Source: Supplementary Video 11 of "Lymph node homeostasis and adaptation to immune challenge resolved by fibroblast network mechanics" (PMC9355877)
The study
The authors study fibroblastic reticular cells (FRCs), the fibroblasts that form a network through mouse lymph nodes, and test how the surface protein podoplanin (PDPN) and its binding partner CLEC-2 relate to the mechanics of these cells and of the tissue.

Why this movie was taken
It is part of an osmotic shock assay in cultured immortalised mouse FRCs. These cells express PDPN T34A, a mutant that cannot bind CLEC-2, induced with doxycycline in a PDPN-knockout line. Detached cells settled for 30 min and were still rounded when treated. Left: CLEC-2 pretreatment (about 2 h), hypotonic medium (50 mOsm); middle: no CLEC-2, hypotonic medium; right: isotonic control (same diluted medium restored to 330 mOsm with mannitol). Phase contrast, 20x, no fluorescent marker. One frame every 30 s for 60 min; clock in seconds. Scale bar 10 µm, printed in the right panel. Panels differ in size; solid black areas are padding.

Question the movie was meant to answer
How do the size and shape of these cells change over an hour in each condition, and does CLEC-2 pretreatment make any difference in cells carrying this mutant?

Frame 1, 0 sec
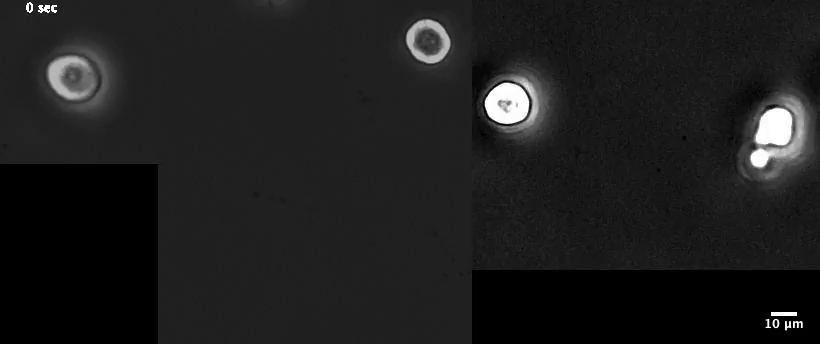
Each fibroblast here is a membrane bag braced by a contractile actomyosin cortex, and the experiment asks how that surface copes when water rushes in. In lymph nodes, FRCs are spread within a network. PDPN couples through ERM proteins to cortical actin and, in earlier work, promotes actomyosin contractility, which CLEC-2 binding dampens. T34A PDPN cannot bind CLEC-2, so pretreatment should make little difference if CLEC-2 acts only through PDPN. Medium at 50 mOsm should drive rapid water entry. A rounded cell can swell by unfolding membrane reserves, but tension in the membrane and cortex then rises, and the cell may bleb, lyse or shed ions and water to recover volume. The mannitol control keeps the dilution but removes the osmotic drive.

At time zero the cells are still compact and unspread, with smooth, nearly round outlines about 17–20 µm across if the scale bar holds for all panels; the CLEC-2-treated cell is slightly oval. One isotonic cell carries a small round body at its edge, perhaps a bleb or an attached fragment. Both hypotonic cells look greyer, with a darker centre, than the strongly refractile controls. Their cytoplasm may already be diluting, but display settings could differ between panels, so each cell is best compared with itself.

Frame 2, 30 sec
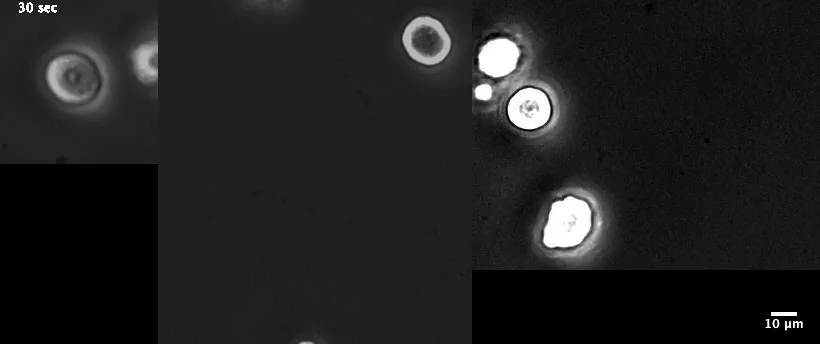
Water is now entering both hypotonic cells, and they are swelling within the first half-minute. Measured to the outer edge of its outline, the cell without CLEC-2 widens from about 17.6 to 19.2 µm, roughly 30% more volume if it stays spherical. Its dark centre expands with it, as expected if incoming water dilutes the cytoplasm and lowers its refractive index. The oval CLEC-2-treated cell widens from about 19.3 to 20.5 µm on average, roughly a fifth more volume; it becomes rounder and its bright rim fades, which also suggests dilution. Both surfaces stay smooth, without blebs or rupture, so the membrane is probably drawing on folded reserves while the cortex still holds. One pair of cells cannot show a CLEC-2 effect.

In the isotonic control, the round cell, apparently the same one carried along by a small field shift, keeps its size and strong refractility. The cell with the small attached body is no longer where it was and other cells have appeared, so unattached cells are drifting and should not be compared one-to-one.

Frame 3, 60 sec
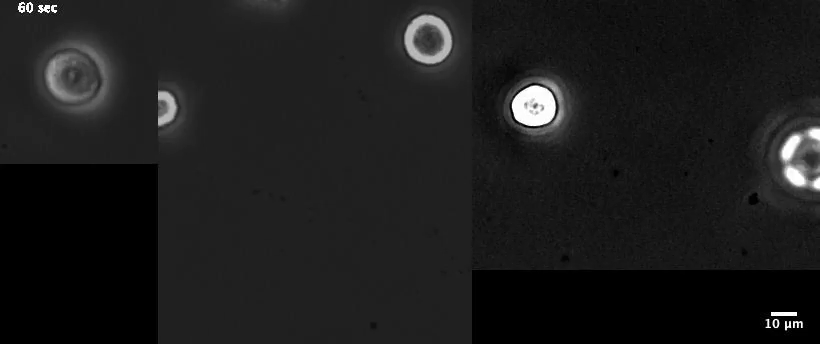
Water is still entering both hypotonic cells, but more slowly than in the first half-minute. The CLEC-2-treated cell gains about 0.7 µm, to 21.2 µm, and loses more of its oval shape, as expected when internal pressure evens out the surface; its interior also keeps fading. The cell without CLEC-2 gains about 0.4 µm, to 19.6 µm, after a step of 1.5 µm before. The osmotic gradient shrinks as the cytoplasm dilutes, and rising membrane and cortical tension may add resistance. Differences this small, in one cell each, are near the measurement limit and do not separate the treatments. Neither cell blebs or bursts, so membrane reserves and cortex are still coping.

The round isotonic cell stays about 17 µm wide and strongly refractile, so dilution without an osmotic gradient does not swell it. Its outline becomes slightly angular, perhaps from uneven cortical contraction. Its neighbours have drifted away, and a newly arrived cell has bright lobes around a darker centre, possibly blebs, but its history is unknown.

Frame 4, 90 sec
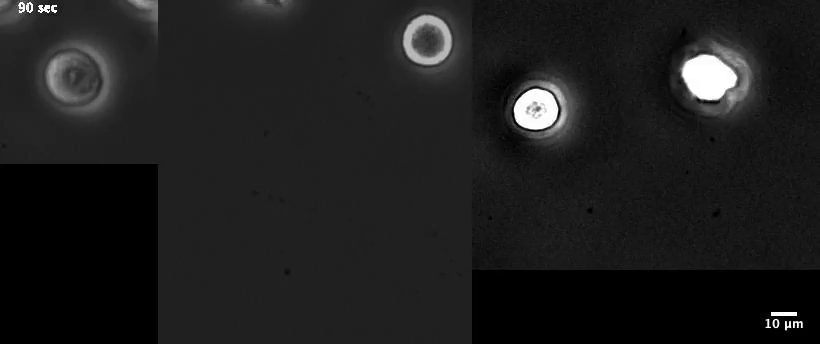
Swelling continues slowly in both hypotonic cells. The cell without CLEC-2 gains about half a micrometre in diameter, to 20.2 µm, close to the measurement limit, while its dark centre widens slightly, so its cytoplasm is probably still diluting. The CLEC-2-treated cell gains less, to about 21.5 µm, with internal texture now visible through its pale body. Most of the visible expansion so far came in the first 30 to 60 seconds. A shrinking osmotic gradient would explain the slowing, perhaps helped by surface tension or early ion loss, but outlines alone cannot separate these. Neither surface blebs or ruptures, and no treatment difference is evident.

The tracked isotonic cell remains about 17 µm wide and refractile. Its slightly angular outline persists unchanged from the previous frame, so uneven cortical tension remains possible. A very refractile, irregular cell with a paler fringe, possibly blebs or thin membrane folds, has drifted in; it may not be the lobed cell seen before.

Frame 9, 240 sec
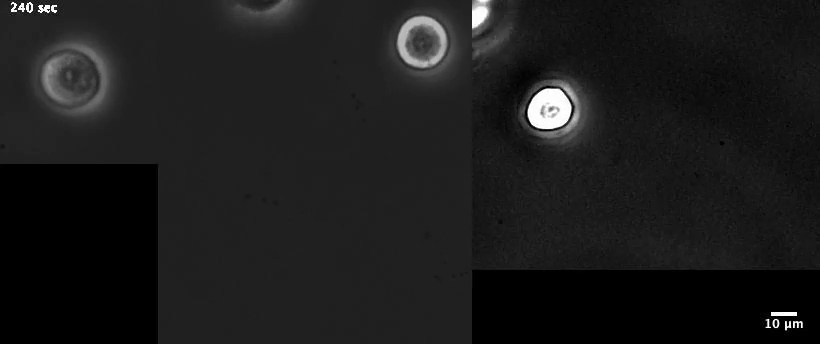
Water entry has slowed sharply in both hypotonic cells but has not stopped, and neither cell has begun to shrink. Over these two and a half minutes each gains about half a micrometre in diameter. The cell without CLEC-2 reaches about 20.7 µm and the treated one about 22 µm; they started at different sizes, so that gap is not a treatment effect. Both have gained roughly half to two thirds of their starting volume if spherical.

Ideal swelling from 330 to 50 mOsm would nearly double the diameter, so something is limiting it well short of that. Early ion loss, non-osmotic cell volume and cortical resistance are all possible, as is incomplete exchange of the medium. In many other cells, volume recovery takes minutes, so shrinkage could still follow. Neither surface blebs or ruptures.

The isotonic cell stays about 17 µm wide and refractile. Its slightly angular outline has lasted throughout, so uneven cortical contraction remains plausible. The irregular neighbour has drifted away.

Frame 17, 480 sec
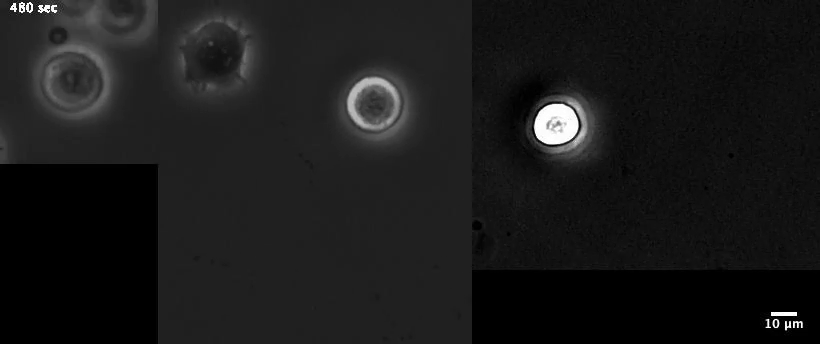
Water is still entering both hypotonic cells, slowly. The cell without CLEC-2 widens gradually from about 20.7 to 21.6 µm, while its bright rim dims and its dark centre broadens, a sign of continuing dilution. If spherical, it now holds nearly twice its starting volume. The CLEC-2-treated cell gains half a micrometre at most, to about 22.3 µm, but it fades and looks more uniform. Neither shrinks, so any ion loss is not yet producing net volume recovery. With no bleb or rupture, membrane reserves and cortex probably still suffice, and no clear treatment difference has emerged.

A second cell without CLEC-2, now fully in view, is phase-dark and angular with short spikes, possibly attached and flattened with retraction fibres or filopodia, or damaged and emptied of refractile content. Its earlier state is unknown.

The isotonic cell stays refractile and about 17 µm wide. Its blunt corner persists, then smooths into a slight oval, consistent with cortical remodelling without swelling.

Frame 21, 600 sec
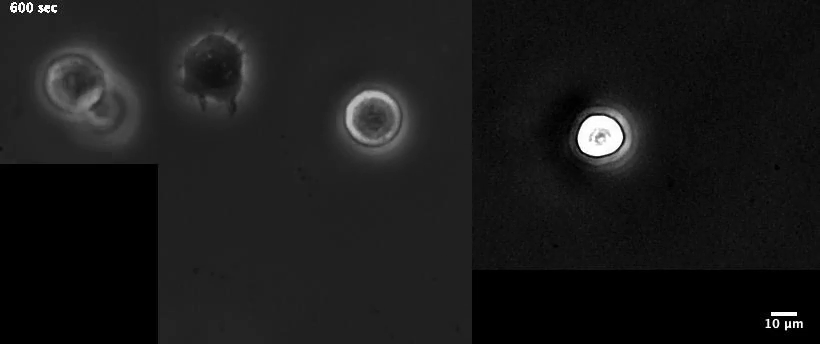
Water still enters the cell without CLEC-2, but only slowly: it gains about 0.4 µm, to 22 µm across, as its dark centre broadens slightly. Ten minutes in, any ion loss has not outpaced water entry, so no volume recovery shows. Its smooth, round edge suggests that membrane and cortex still share the load without separating.

The CLEC-2-treated cell holds at about 22 µm, so its swelling appears to have stopped first. The rounded body now overlapping its lower edge appears within one frame, has its own broad halo and follows other drifting cells, so it is probably a passing neighbour. A sudden large bleb is possible but less likely, because the main body has not shrunk. A treatment difference is still not evident.

The dark cell without CLEC-2 lengthens two lower processes by a few micrometres while some side spikes shorten. This could be active protrusion, or passive stretching and swaying of membrane strands, so viability remains unsettled. The isotonic cell stays about 17 µm wide and refractile, still slightly angular.

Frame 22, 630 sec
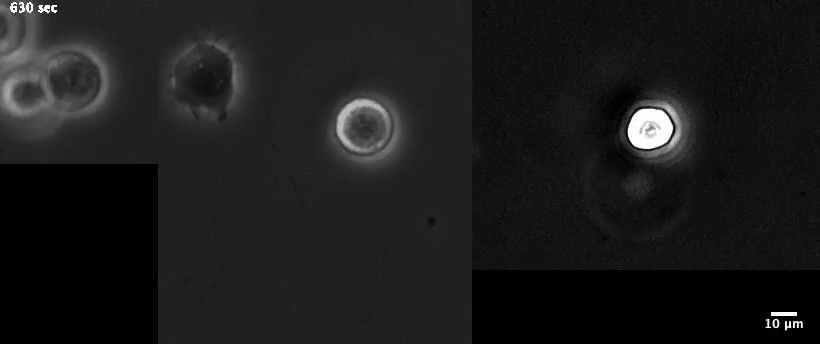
The two hypotonic cells hold their volume over this half-minute, so water entry is now nearly matched by whatever opposes it. Both are about 22 µm wide, with no measurable swelling or shrinkage. Both keep smooth, round edges, so neither rupture nor volume recovery has begun, and the treatments still look alike.

The rounded body is gone from the lower edge of the CLEC-2-treated cell, leaving its outline whole, while a similar small body now lies on its opposite side. A large bleb would be unlikely to vanish or switch sides this fast, so a drifting neighbour is better supported.

The dark cell's lower processes are shorter and blunter, reversing the earlier lengthening; swaying or focus could explain this as well as retraction, so its viability stays open. The isotonic cell remains about 17 µm wide and refractile, but has several distinct corners, consistent with uneven cortical tension without swelling. It sits almost 20 µm from where it was, far too fast for fibroblast crawling, so the field has moved or flow has carried it.

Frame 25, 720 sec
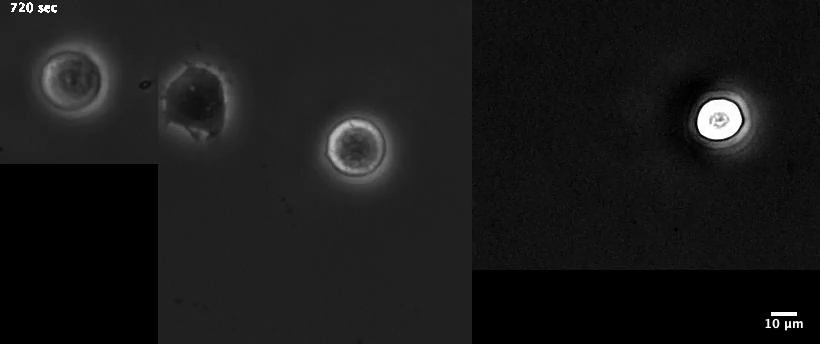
Both hypotonic cells now hold a swollen steady state, each about 22 µm wide: over these 90 seconds, any water still entering is nearly matched by what opposes it. Twelve minutes in, neither shows clear volume recovery, blebbing or rupture, so membrane and cortex probably still bear the load. If spherical, the cell without CLEC-2 holds about twice its starting volume and the treated cell about one and a half times. The treated cell keeps a whole, round outline after its overlapping neighbours leave, which further supports passing cells over a bleb. Different starting sizes and an oval start make the gap in swelling unsafe to read as a treatment effect.

The dark cell and the swollen cell without CLEC-2 shift together, keeping their spacing, so the field probably moved and both may be resting on the substrate. The dark cell keeps its short processes without clear growth, leaving its viability open.

The isotonic cell remains about 17 µm wide and refractile and keeps its oval, blunt-cornered outline. It has been carried a further 25–30 µm as one smooth drift, so it can be followed as the same cell.

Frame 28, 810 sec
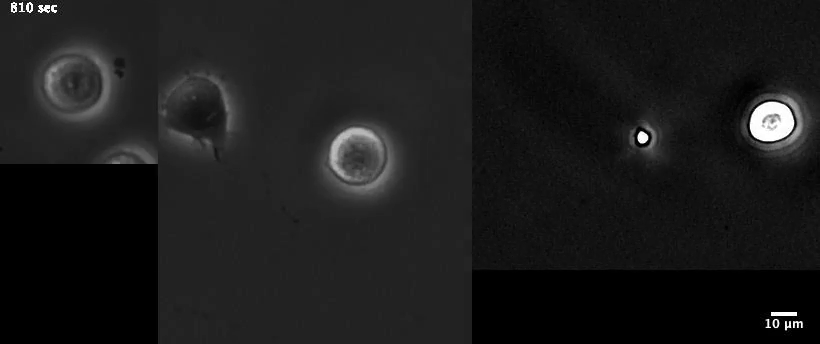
Both hypotonic cells keep their swollen volume over these 90 seconds, each staying about 22 µm wide, so water entry and whatever opposes it remain nearly balanced. Neither shows clear volume recovery, blebbing or rupture, and no treatment difference emerges. In the cell without CLEC-2, the bright rim thickens on one side and thins on the other as its dark centre moves off-axis. Its contents may have shifted, or the cell may have rolled or tilted within an unchanged round outline. Two small dark particles have drifted to within a few micrometres of the CLEC-2-treated cell, still clearly separate from its edge.

The dark cell without CLEC-2 draws out one lower process by about 4–5 µm, steadily from frame to frame, as that side of its body tapers towards it. This fits active protrusion or a body pulled against an attached strand better than random swaying, but passive stretching by flow is not excluded, so viability stays open.

The isotonic cell remains about 17 µm wide and refractile, with small outline changes only. The tiny refractile bodies near it are probably drifting debris or fragments, with no sign that the cell shed them.

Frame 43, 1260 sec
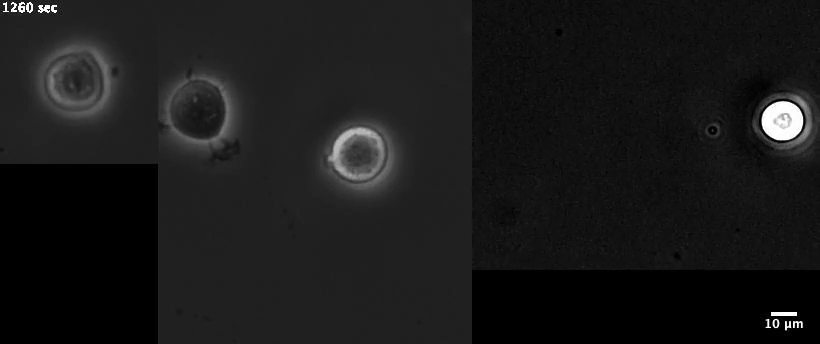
Both hypotonic cells pass their peak and begin to shrink. The cell without CLEC-2 reaches about 22.3 µm near 900 seconds, about twice its starting volume, then narrows to 21.6 µm, roughly a tenth less volume if spherical. Its dark centre contracts and its rim brightens, so water is probably leaving a reconcentrating cytoplasm. A nub first seen near 840 seconds becomes a bright knob 2–3 µm wide on its edge, with dark material beside it. This could be a small bleb over a weakened cortex, but a surface point held by an attached strand as the cell draws in fits at least as well. The CLEC-2-treated cell drifts down only from about 22 to 21.7 µm and gains a lasting shoulder with a clearer inner contour, perhaps a shallow bulge or rearranged contents. Neither bursts.

The dark cell's tapered side rounds up as its lower process curls into an irregular clump, and the body narrows from about 23.5 to 22 µm. Withdrawal from attached strands now looks likelier than active protrusion.

The isotonic cell also changes: it loses its corners and narrows from about 17 to 16.5 µm. Rounding up could account for part of this, so not all narrowing need be recovery from swelling.

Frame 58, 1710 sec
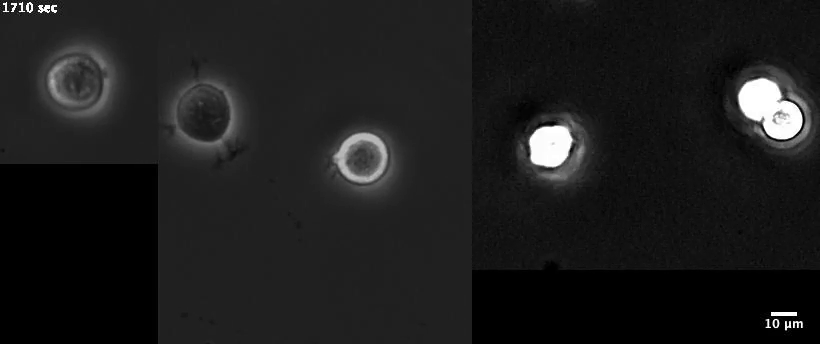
The swollen cell without CLEC-2 keeps recovering volume: it narrows steadily from about 21.6 to 20.4 µm across, roughly 15% less volume if spherical. Its dark centre contracts further and its rim brightens, reversing the earlier dilution signs, so water is probably leaving as the cell sheds ions and osmolytes; a focus change could add to the brightening but would not easily explain the steady narrowing. Its surface knob persists but tapers, with fine strands beside it, so an attached strand holding the retreating surface now looks likelier than a bleb.

The CLEC-2-treated cell narrows more gently, from about 21.7 to 21.3 µm, and its shoulder flattens. A dark particle that has hovered beside it closes the gap and comes to rest on its edge, so the new knob there is debris rather than membrane. The slower narrowing, in one cell each, is no evidence for a CLEC-2 effect.

The dark cell rounds up and its interior becomes less dark while its clumped process opens into thin branched strands, more like retraction fibres or remnants than growth. The isotonic cell narrows only slightly, to about 16 µm; the irregular refractile cell touching it probably drifted in, since it arrives abruptly alongside another and the original cell has not shrunk.

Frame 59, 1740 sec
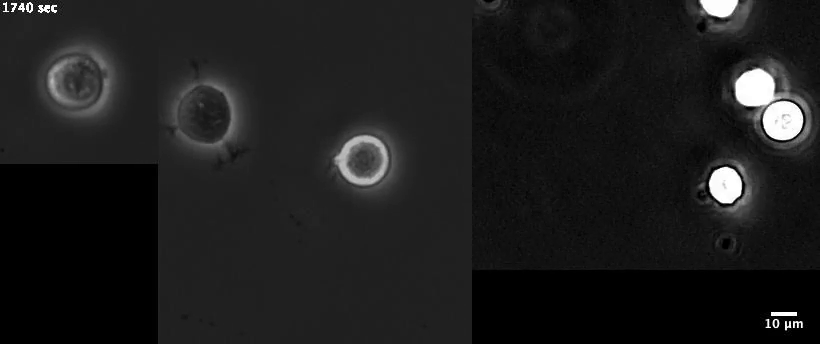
Both hypotonic cells hold their volume over this half-minute, so any net water loss is too slow to measure. The cell without CLEC-2 stays near 20.4 µm with its brighter rim, keeping its earlier narrowing without clearly extending it; recovery remains probable. Its tapered knob persists, neither growing nor retracting as an active bleb might, so an attached strand remains likely. The CLEC-2-treated cell stays about 21 µm wide, and no treatment difference emerges. The dark cell and its strands barely change.

The tracked isotonic cell remains refractile and similar in size, with its round edge now complete as the touching neighbour slides a few micrometres away. With no visible bridge or shrinkage, this supports a loosely resting neighbour over a bleb or division. The separate angular cell has gone, and a smaller, smoother cell with a small body at its side appears elsewhere; this is probably cell turnover by drift, not shrinkage.

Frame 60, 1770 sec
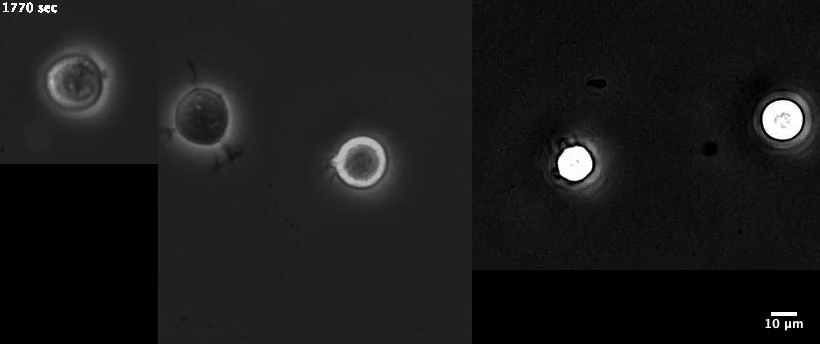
Both hypotonic cells hold their volume over this half-minute, so water entry and loss remain nearly balanced. The cell without CLEC-2 stays about 20 µm wide with its thick bright rim, so the earlier narrowing persists but does not measurably advance, and the CLEC-2-treated cell stays about 21 µm. The attached knob looks slightly broader at its base, a change too small to settle whether it is bleb or debris. Neither cell ruptures, and no treatment difference emerges.

The tracked isotonic cell remains refractile and about 16–17 µm wide after its former neighbour leaves entirely, with no torn edge or tether. This strengthens the case for a loosely resting neighbour over a bleb or division. A smaller isotonic cell with irregular bodies at its edge now lies about 60 µm from where a similar cell was. If it is the same one, that is far too fast for fibroblast crawling, so flow probably carried it; it could equally be a new arrival.

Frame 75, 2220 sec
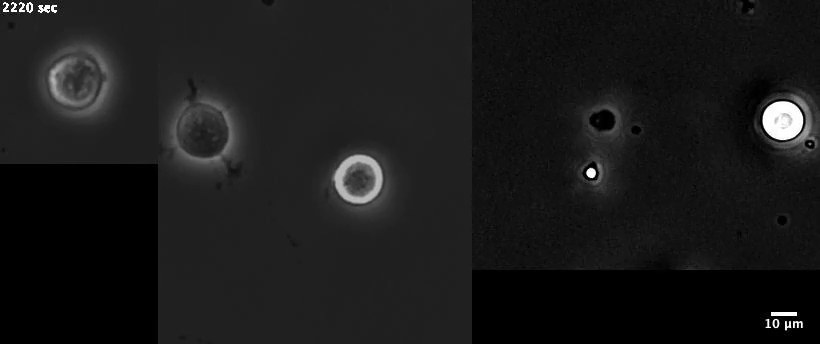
The cell without CLEC-2 keeps losing a little water: it narrows by about half a micrometre, to 19.8 µm, while its darker centre contracts inside a bright rim. A cell shedding ions and osmolytes would reconcentrate its cytoplasm this way, so volume recovery remains probable, though slow and incomplete. Its knob shrinks over several minutes until the edge is nearly smooth, while the strands beside it part from the cell. A surface point released from its attachment would look like this; a bleb drawn back in or a rolling cell could look similar.

The CLEC-2-treated cell narrows slightly, to about 20.8 µm, with a clearer crescent between its textured body and outer edge, perhaps a shallow bulge or rearranged contents. Its interior brightens again, so it is probably reconcentrating too. One cell per condition still shows no CLEC-2 effect. The dark cell shrinks a little, from about 21 to 20.4 µm, and becomes less dark as its strands bunch up.

The tracked isotonic cell stays about 16 µm wide and refractile. Its neighbour has gone, and the roughly 4 µm bright body that drifts in is too small to be that cell and is probably a fragment.

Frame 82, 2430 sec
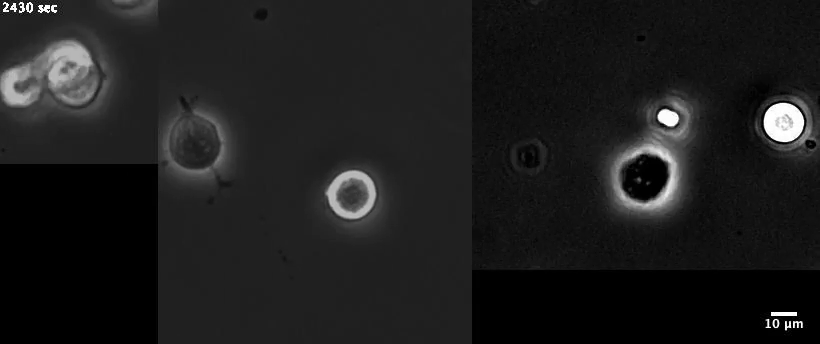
The cell without CLEC-2 holds steady after its earlier narrowing, at about 19.7 µm across, so water entry and loss are again almost balanced. Its dark centre and bright rim barely change, so reconcentration has nearly stopped along with the narrowing. A small point is again visible on the side where the knob had faded, so cell rolling or focus may have hidden it rather than it having been drawn back in or lost.

The CLEC-2-treated cell stays close to 21 µm wide until a bright, two-lobed body arrives abruptly and overlaps it. The cell's far edge remains intact, favouring passing cells over a bleb or rupture. One cell per condition still cannot test CLEC-2.

The dark cell becomes teardrop-shaped, with fold-like lines converging on its upper strand, as if pulled by an attachment; active contraction and passive drag remain possible.

The tracked isotonic cell stays about 16 µm wide and refractile. The large dark, granular body that drifts in could be a damaged or out-of-focus cell.

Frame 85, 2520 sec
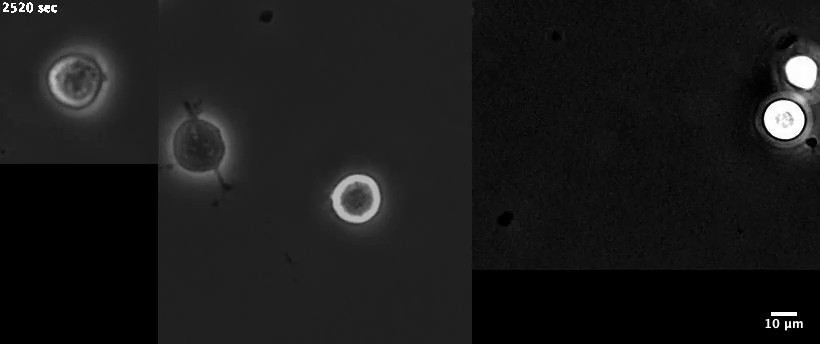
Both hypotonic cells hold their volume over these 90 seconds, so water entry and loss stay almost balanced. The cell without CLEC-2 remains about 19.6 µm across with a bright rim and a small point on its edge, keeping its partial recovery without measurably extending it. The CLEC-2-treated cell is still about 20.5 µm wide and whole once the two-lobed body leaves within 30 seconds, which confirms a passing neighbour rather than a bleb. Since their peaks the two have lost comparable volume if spherical, about a third without CLEC-2 and a little over a fifth with it, the treated cell more gradually. One cell each cannot show a CLEC-2 effect.

The dark cell loses its teardrop shape and folds, rounding up as its upper strand spreads slightly and its lower one stays attached. Whatever pulled on it has probably eased, through a slackened attachment or relaxed contraction; its viability remains open.

The tracked isotonic cell stays about 16 µm wide and refractile. The granular body drifts off within a minute, so it was unattached, and a smaller refractile cell arrives abruptly beside the tracked cell, too suddenly for division or blebbing.

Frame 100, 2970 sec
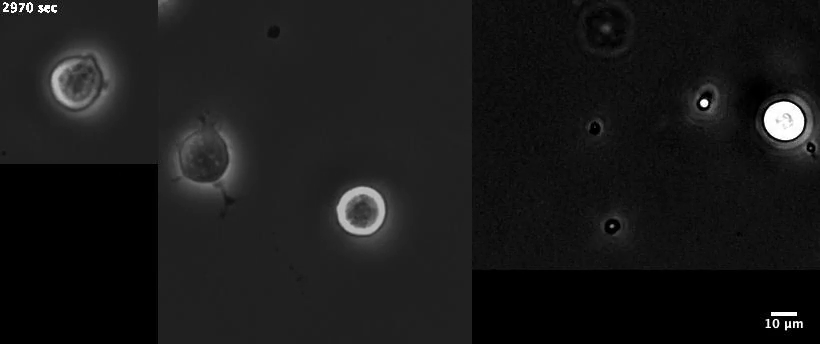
The CLEC-2-treated cell loses a little more volume, narrowing from about 20.5 to 20.1 µm as its bright rim strengthens, while its surface gives way locally: over several minutes a low shoulder sharpens into a lasting peak where a thin outer edge stands off the textured body. Gradual growth in place, away from the particle resting on its edge, favours a shallow bleb over a weakened cortex, though a membrane fold, or surface left slack as the cell shrinks, could look similar.

The cell without CLEC-2 stays near 19.7 µm, and its dark centre and bright rim do not measurably change, so its net water loss has stopped. Its edge point fades again. The treated cell is thus still recovering volume while the untreated one is not, but one of each cannot show a CLEC-2 effect.

The dark cell tapers towards its upper strand again while its lower strand holds, so tension has returned, whether by contraction or drag. Its body narrows slightly and its interior keeps brightening.

The isotonic cell remains about 16 µm wide, round and refractile. Its neighbour leaves within a minute, further evidence of drift.

